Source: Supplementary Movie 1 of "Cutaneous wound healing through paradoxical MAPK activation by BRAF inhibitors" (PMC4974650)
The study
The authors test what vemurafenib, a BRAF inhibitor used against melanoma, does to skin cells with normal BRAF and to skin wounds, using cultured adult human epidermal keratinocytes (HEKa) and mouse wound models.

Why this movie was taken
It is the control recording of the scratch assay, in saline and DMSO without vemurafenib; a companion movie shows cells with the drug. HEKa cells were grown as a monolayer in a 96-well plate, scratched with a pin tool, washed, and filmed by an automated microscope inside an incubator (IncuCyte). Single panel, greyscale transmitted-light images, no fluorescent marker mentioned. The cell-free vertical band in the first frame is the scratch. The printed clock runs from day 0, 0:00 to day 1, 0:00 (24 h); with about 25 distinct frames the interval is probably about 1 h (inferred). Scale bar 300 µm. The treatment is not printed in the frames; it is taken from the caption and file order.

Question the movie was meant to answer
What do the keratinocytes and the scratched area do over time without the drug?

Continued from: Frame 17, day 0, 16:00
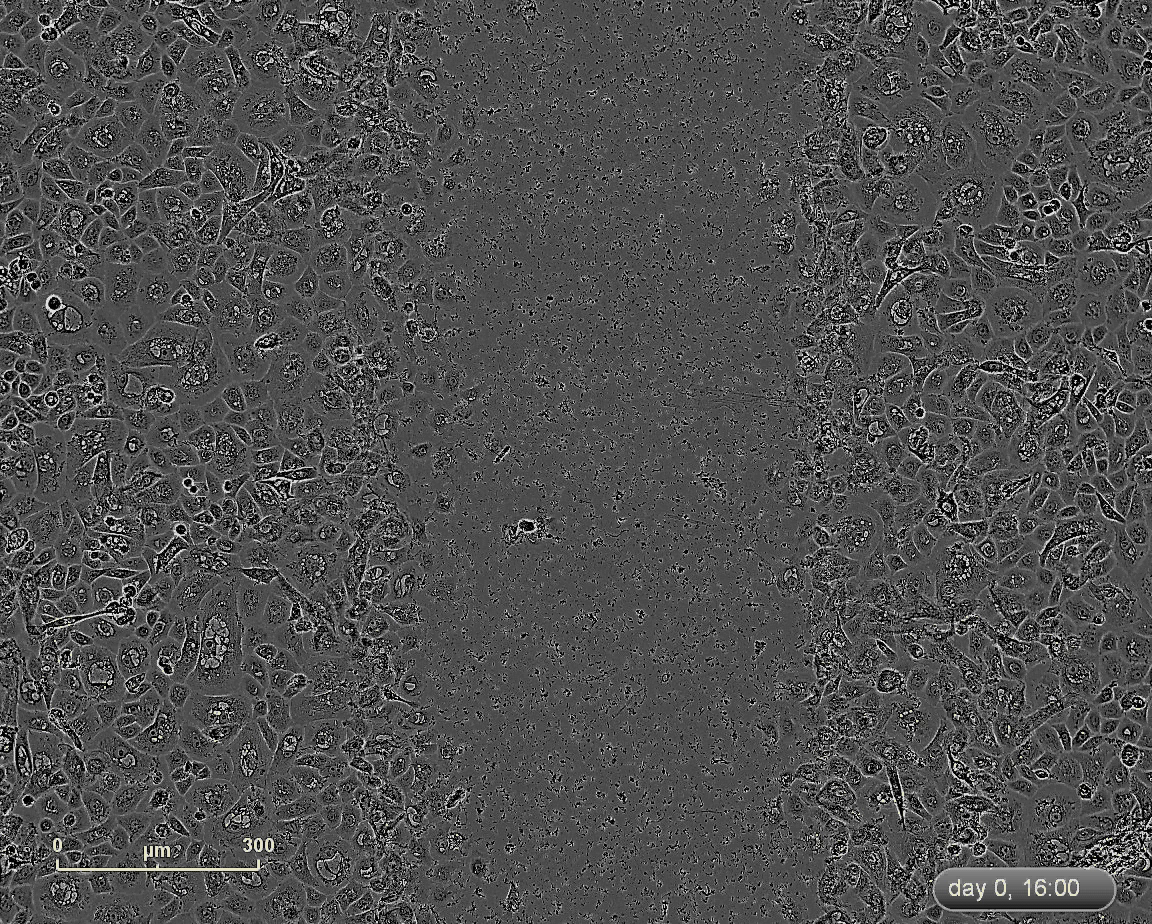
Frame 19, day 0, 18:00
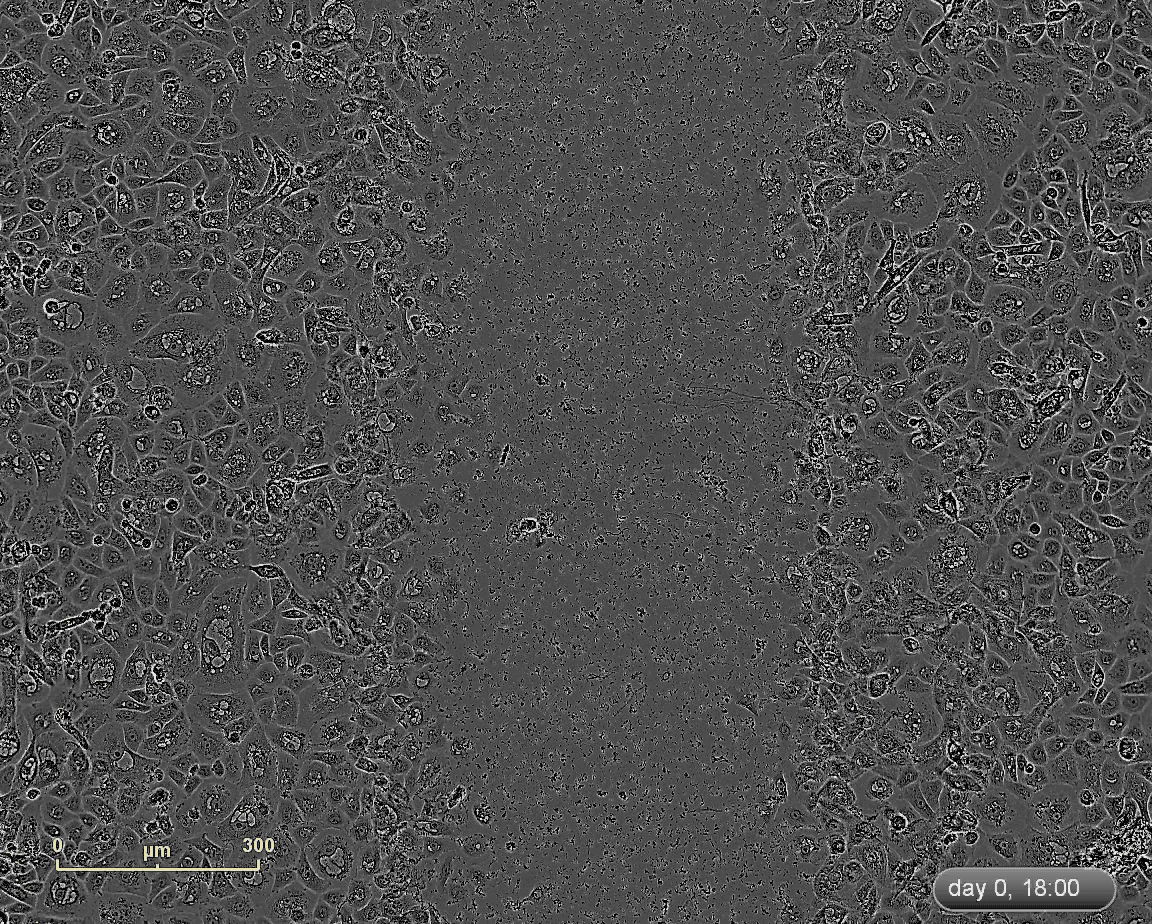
The sheet keeps closing, and the right margin now clearly contributes, advancing about as much as the left. The gap narrows by roughly 10–20 µm, to about 490–500 µm. Flat cells on the upper and middle left edge move out, while the cells at the mid-left outpost hold their ground. Cells along the right spread singly, and by 18:00 one probable spread cell lies about 40 µm ahead of the lower right margin. The right side is therefore late rather than incapable of migrating. The front stays ragged, so coordination probably still limits the pace.

Behind the left edge, beside the large vacuolated cell, a touching round pair at 17:00 is replaced an hour later by two flatter, narrow cells. Recent daughters re-spreading best explain this, although mitosis was not caught. The vacuolated cell stays put while many of its distinct vacuoles give way to fewer, larger, irregular compartments, strengthening the case for fusion. The slender cell farther back shortens and thickens, probably by retracting its long process, without heading for the wound.

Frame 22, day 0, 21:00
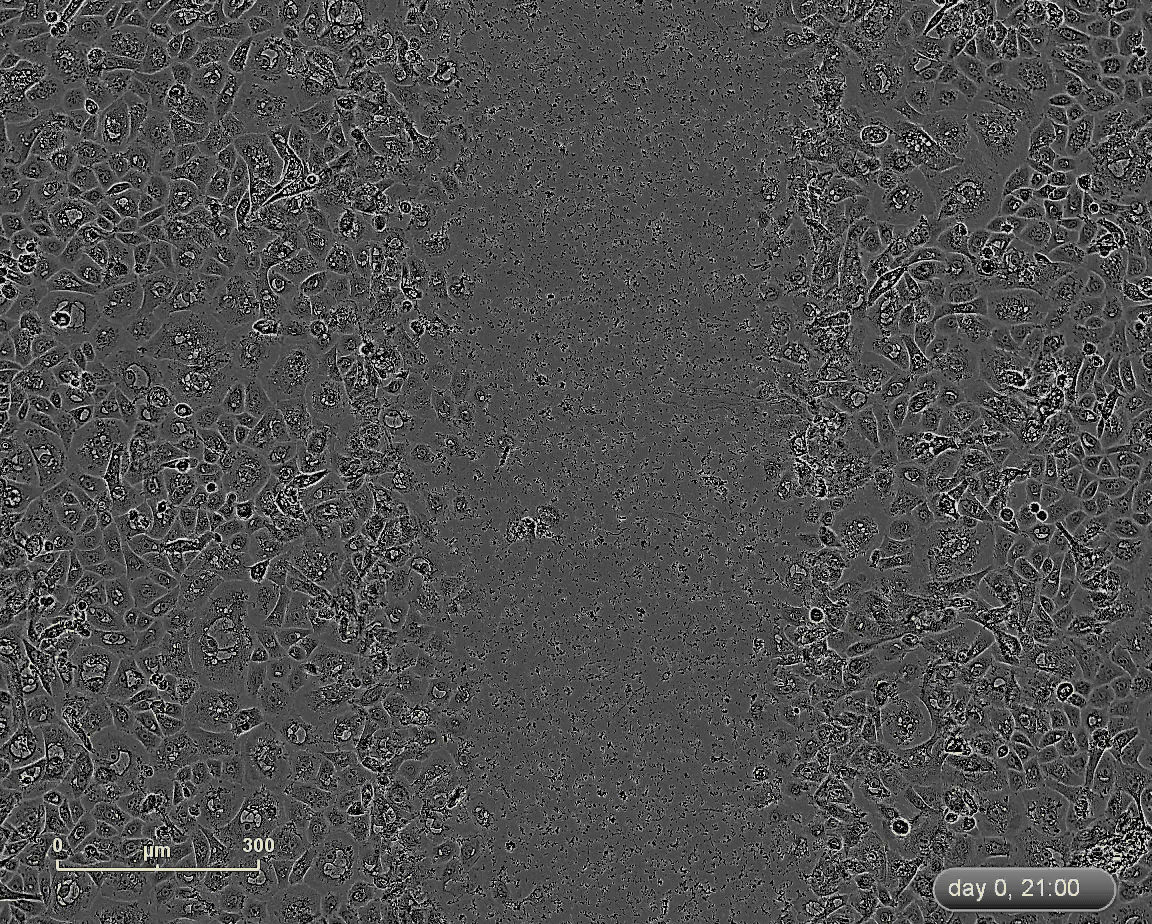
The sheet keeps closing at its slow pace, with both margins now contributing. Flat cells on the middle and lower left edge fill in around earlier outposts, and faint cells thicken the lower right edge, leaving the gap at roughly 470 µm. The spread cell ahead of the lower right margin probably holds its forward position: a cell there is compact at 19:00, drawn out and slender at 20:00, and still present though fainter at 21:00. On both sides, then, isolated cells stay out in front for hours while others spread into the space behind them. Whether they pull those cells or simply arrive first cannot be told.

At the lower right margin, a bright round cell at 19:00 gives way an hour later to small, flat neighbours, probably daughters. Scattered round cells and pairs keep appearing behind both margins, consistent with continued division, loosening or both.

Far behind the left edge, a round body that sat against a vacuolated cell at 18:00 and 19:00 lies within its outline by 20:00 and remains there at 21:00. The cell may be engulfing a dying neighbour or a loose cell, but simple overlap is possible. The large stationary cell still does not migrate, and its irregular vacuoles rearrange around a rounder central area.

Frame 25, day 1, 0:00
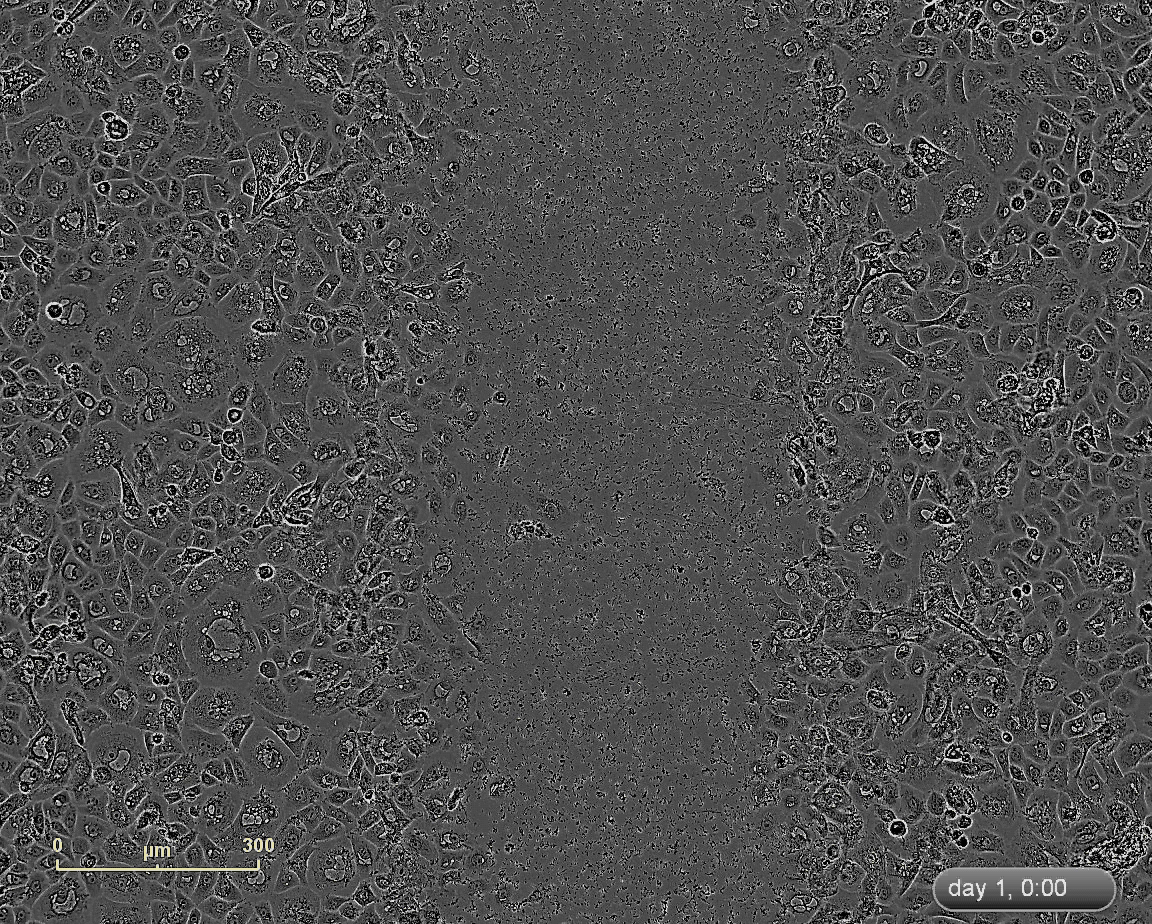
The sheet ends the day with the wound open: without drug, the gap falls from about 700 to 440–450 µm, roughly a third of its width. The last three hours add only about 20 µm, still through individual edge cells. Along the left margin, slender cells now point into the gap, and one small cell at the long-held middle outpost moves slightly farther out. The right margin gains little. Migration in this well is thus slow and poorly coordinated, but normal signalling alone need not be the reason: specks have built up all day and many cells are vacuolated, so stress may also hold the cells back. ERK activity was not measured.

Division probably continues on both sides. Behind the left edge, a rounded cell at 22:00 becomes a close pair by 23:00, and at the right edge the cell that was round at 21:00 is replaced by two small, flat cells at 22:00. Near the left-hand pair, a vacuolated cell stays flat until 23:00, then contracts within an hour into a bright, lobed mass. Blebbing death is likely, though detachment is possible. The large stationary cell remains spread, so vacuolation alone does not predict such collapse.

The round body suspected of being engulfed now sits bright and intact at its host's vacuole border, weakening the engulfment reading and favouring overlap.

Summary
Keratinocytes joined by cell-cell junctions and anchored through integrins normally respond to a cut by polarising and crawling into free space. In other keratinocyte cultures, EGFR-RAS-RAF-MEK-ERK signalling and Rac-driven actin support this; neither was measured here. After the scratch (0:00, gap about 700 µm), the sheet hardly advanced for three hours. By 6:00, flat cells were spreading from the left margin, leaving about 600 µm at 8:00 and 550 µm at 12:00. A few scouts ran ahead; one probably divided at about 15:00, and cells held its outpost to the end while others filled in behind. Closure continued without a real pause. The right margin joined clearly by 18:00 (about 490–500 µm), and the gap ended at about 440–450 µm at 24 h. Behind the edges, cells shuffled without a shared direction. Several round cells became pairs and pairs re-spread, so some division is likely. Many large cells became vacuolated, and one probably died or detached late.

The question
Without drug, keratinocytes migrate into the scratch slowly and unevenly, and the wound stays open at 24 h. About a third of its width is covered, roughly 10 µm per hour for both margins together. The frames at 0:00, 12:00, 18:00 and day 1, 0:00 show this clearly. Closure comes mainly from flat edge cells spreading piecemeal, with a possible small contribution from division. The movie answers clearly what the scratched area does, but only partly how: actin, ERK activity and cell cycle are not visible. In the companion recording with vemurafenib, cells bridge a similar gap within about 8–9 h. Each movie is one field of one well, so the size of the drug effect needs replicates.

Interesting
First, the margins are unequal: the left advances roughly 145–165 µm, the right about 65–85 µm. The asymmetry is clear here; its cause is not. Damage from the pin, local density or differentiation could explain it. Test with replicate wells, death dyes and staining for keratin 14, involucrin and integrins.

Second, vacuoles enlarge in many cells far from the wound and become fewer and irregular, most clearly in the large stationary cell. Specks also build up steadily in the gap, about seven times denser at 5:00 than in the companion well, where cells are much less vacuolated. Particle uptake or stress in this well could therefore contribute to both vacuolation and slow closure, as could a missing drug effect. I am moderately sure of vacuole fusion, unsure of cause; the specks may be debris, precipitate or microbes. Test with LAMP1, dextran uptake, senescence markers, cell-free and unscratched wells, and a sterility check.

Third, scouts hold forward positions for hours, but whether they recruit followers is unresolved: cells fill in behind them slowly, and stretches without scouts advance too. Weak junctional coupling or simple arrival order could explain this. Confidence is low to moderate, because thin cells are hard to trace. Test with nuclear tracking, E-cadherin and actin reporters, traction microscopy and an ERK biosensor.

